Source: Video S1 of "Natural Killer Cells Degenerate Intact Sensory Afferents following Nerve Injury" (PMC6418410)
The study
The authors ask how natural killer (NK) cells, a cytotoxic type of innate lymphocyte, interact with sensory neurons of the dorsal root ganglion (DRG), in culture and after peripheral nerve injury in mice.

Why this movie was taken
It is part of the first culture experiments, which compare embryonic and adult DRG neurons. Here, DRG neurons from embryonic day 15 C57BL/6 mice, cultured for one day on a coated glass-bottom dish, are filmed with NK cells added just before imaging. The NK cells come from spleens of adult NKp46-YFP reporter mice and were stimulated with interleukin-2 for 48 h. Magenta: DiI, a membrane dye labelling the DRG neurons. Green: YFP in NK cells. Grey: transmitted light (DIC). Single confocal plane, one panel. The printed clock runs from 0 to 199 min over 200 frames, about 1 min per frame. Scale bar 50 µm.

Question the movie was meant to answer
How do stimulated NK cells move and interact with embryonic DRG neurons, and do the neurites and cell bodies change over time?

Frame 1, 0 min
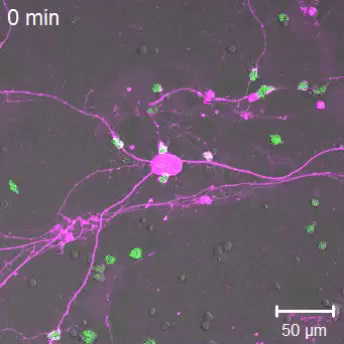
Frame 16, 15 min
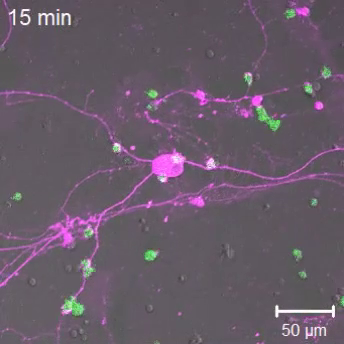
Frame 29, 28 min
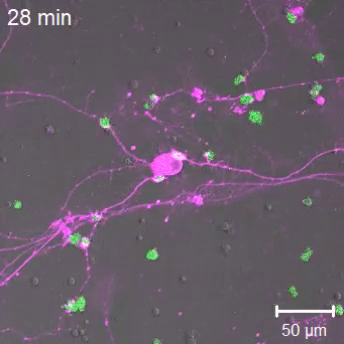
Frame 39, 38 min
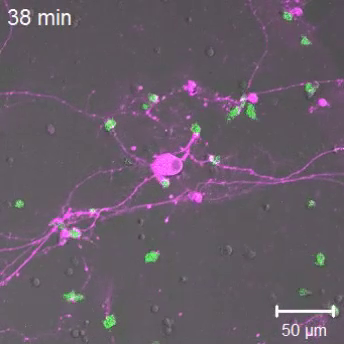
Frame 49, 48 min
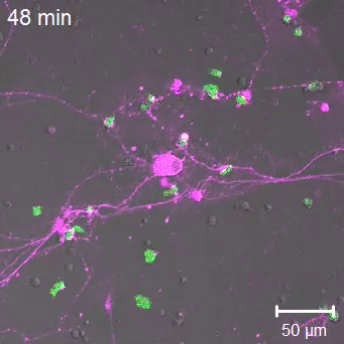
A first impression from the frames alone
A thin, already beaded process without an obvious NK cell outlasts thicker contacted neurites. Seen: the arched process is thinner and beaded from the start, yet can be followed as a dotted arc until about 79-90 min. The thicker, smoother descending and upper left neurites, which carried NK cells, break by 38 and 48 min. No bright YFP cell sits on the middle of the arc in the sheets; a dim, immobile cell lies near its origin. Inference: this is a within-neuron control pointing to local contact, rather than calibre, prior beading or general culture decline, as the main predictor of early loss. It weakens the notes' idea that already beaded neurites simply fail first. It is one process only.

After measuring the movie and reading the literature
Thin nerve branch outlasts two attacked branches
In one cultured embryonic sensory neuron, a thin branch with no labelled killer cell on its shaft broke later than two thicker branches that carried killer cells, but earlier than a third thick branch that also carried one, so contact alone does not explain the order.

The main limit comes first. This is one arc on one neuron, and there is no neuron-only or unstimulated-NK movie. The neurite-level tests that could be run do not show that contact is the main predictor of loss.

What is seen is this. A thin arc, with under half the DiI contrast of the descending neurite, has no YFP-labelled NK cell within 11 µm of its proximal half for 100 minutes. The nearby dim cell carries no YFP, though it could be an unlabelled lymphocyte. The descending neurite, touched by two cells on average and at most three, beads and breaks by about minute 24-28. The upper-left neurite, with one cell, gaps at 48 and the arc at 53.

The counts go against the strong reading. By first gap the arc outlasts only 3 of 11 other neurites and breaks before 8. Among three thick neurites with early shaft contact it outlasts two. The third, the right neurite, carries an NK cell for 83 of 91 minutes and gaps at 61. Some neurites without shaft contact fail early, such as the upper-right one, half lost at 32 minutes. The arc is also not clearly more beaded at the start, and its far end lies in a tangle that NK cells touch from about minute 50.

Over 57 segments contact predicts early loss (rho -0.56), but without the descending neurite this is -0.20, p=0.17, and with ten neurites p=0.055. Counting touching cells over 12 neurites gives p=0.04, 0.29 and 0.45 at three thresholds, so a rule based on attacker number is not supported either. Calibre does not protect: its correlation with half-loss is near zero, and thicker segments keep a smaller fraction at 60-70 minutes (rho -0.37, p=0.005).

Fading adds doubt. Thin adult neurites drop to 0.63 by 30 minutes and level off, so the arc's first 30% proves no damage, and a haze drop at 80-95 minutes makes late end points unsafe.

My inference is that one branch was broken early by local attack, and the rest faded with the whole cell. Cause is untested. The paper already shows that contact is needed (Figure S1C) and reports neurite destruction in this movie; later work shows regional damage to human axons. What remains new is a description of branch order in one neuron, which weakly argues against thin branches simply failing first.

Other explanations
A. Number of NK cells sets the break time. FOR: the descending neurite has the most (mean 2.1) and breaks first of the thick ones. AGAINST: only one neurite had more than one; the rank test fails at two of three thresholds, and is -0.52, -0.19, -0.04 without the descending one. It is longer than most, so it also meets more cells. About 15%.

B. Loss spreads from the tangle end. FOR: arc segment 50-62 is at 0.50 by min 30, others 0.66-0.98; YFP touches the end from about min 50. AGAINST: the next segment toward the tangle is 0.94 at min 30 (perhaps contaminated by the moving tangle). About 25%.

C. Fading, focus or compression. FOR: thin adult DiI neurites fall to 0.63 by 30 min, then 0.57-0.75; field haze drops at about min 80-95 and partly recovers by 120. AGAINST: the arc goes on to 0.17 by min 90; DIC sharpness is steady. About 90% as contributor, 10% as sole cause.

D. Thin branches fail first. FOR: the arc gaps before all three uncontacted thick or thinner long-lived branches named above. AGAINST: thin left fine, bottom-left and twig last 72-86 min by half-loss; calibre does not predict half-loss (rho -0.39, p=0.21 at neurite level, in the opposite direction). About 10%. Thinness as protection: about 15%, same test, not significant.

E. The arc is from another cell. It reaches the soma edge beside the upper-left root, but one plane of DiI cannot prove continuity. About 20%.

F. General culture decline in NGF-free medium. AGAINST: neuron-only and transwell embryonic cultures look intact in Figure S1C. FOR: those are fixed cultures, not DiI-imaged ones. About 15% as main cause of the common decline.

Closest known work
Nearest: PMC6418410 (source, opened). Same: contact with stimulated NK cells is needed for embryonic neurite fragmentation, with this movie as an example. Differs: tested per culture, not per branch.

PMC12853809 (opened): primed human NK cells in the neurite compartment fragment distal (p=0.0079) but not proximal (p=0.16) human sensory axons. Same: regional damage. Differs: end point, many axons.

PMC5015069 (opened): local rotenone destroys treated axon endings with minor, slow retrograde spread. Same: local insult, partly spared remainder. Differs: chemical, no immune cells.

PMC8100528 (opened by passage): CD8 T cells tracked on human neural cells; no neurite-loss comparison found. PMC3219726: seen in search only. Backström et al. 2000: cited by the source, not found or opened.

Left as new: only a description of the order of branch loss in one neuron.

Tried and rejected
- Number of attackers as the rule: tested in a check, not supported beyond the descending neurite. My earlier '3-5 cells' was too high; the count is mean 2.1, at most 3, in the first 20 min.
- Fixed absolute gap threshold: meaningless for very faint branches.
- Loss of several branches at min 83-91 as neuron death: a haze drop occurs at that time and partly reverses.
- Total contact time: biased, since lasting branches collect more; the first 20 min were used.
- Static debris as bleaching control: inconsistent; the adult movie was used.
- The bright ridge climbing the arc after min 40 is read as the moving tangle, not regrowth.
- NK cells at neurite ends as the rule: chosen after seeing the data, with a counterexample (bottom-left), so not claimed.

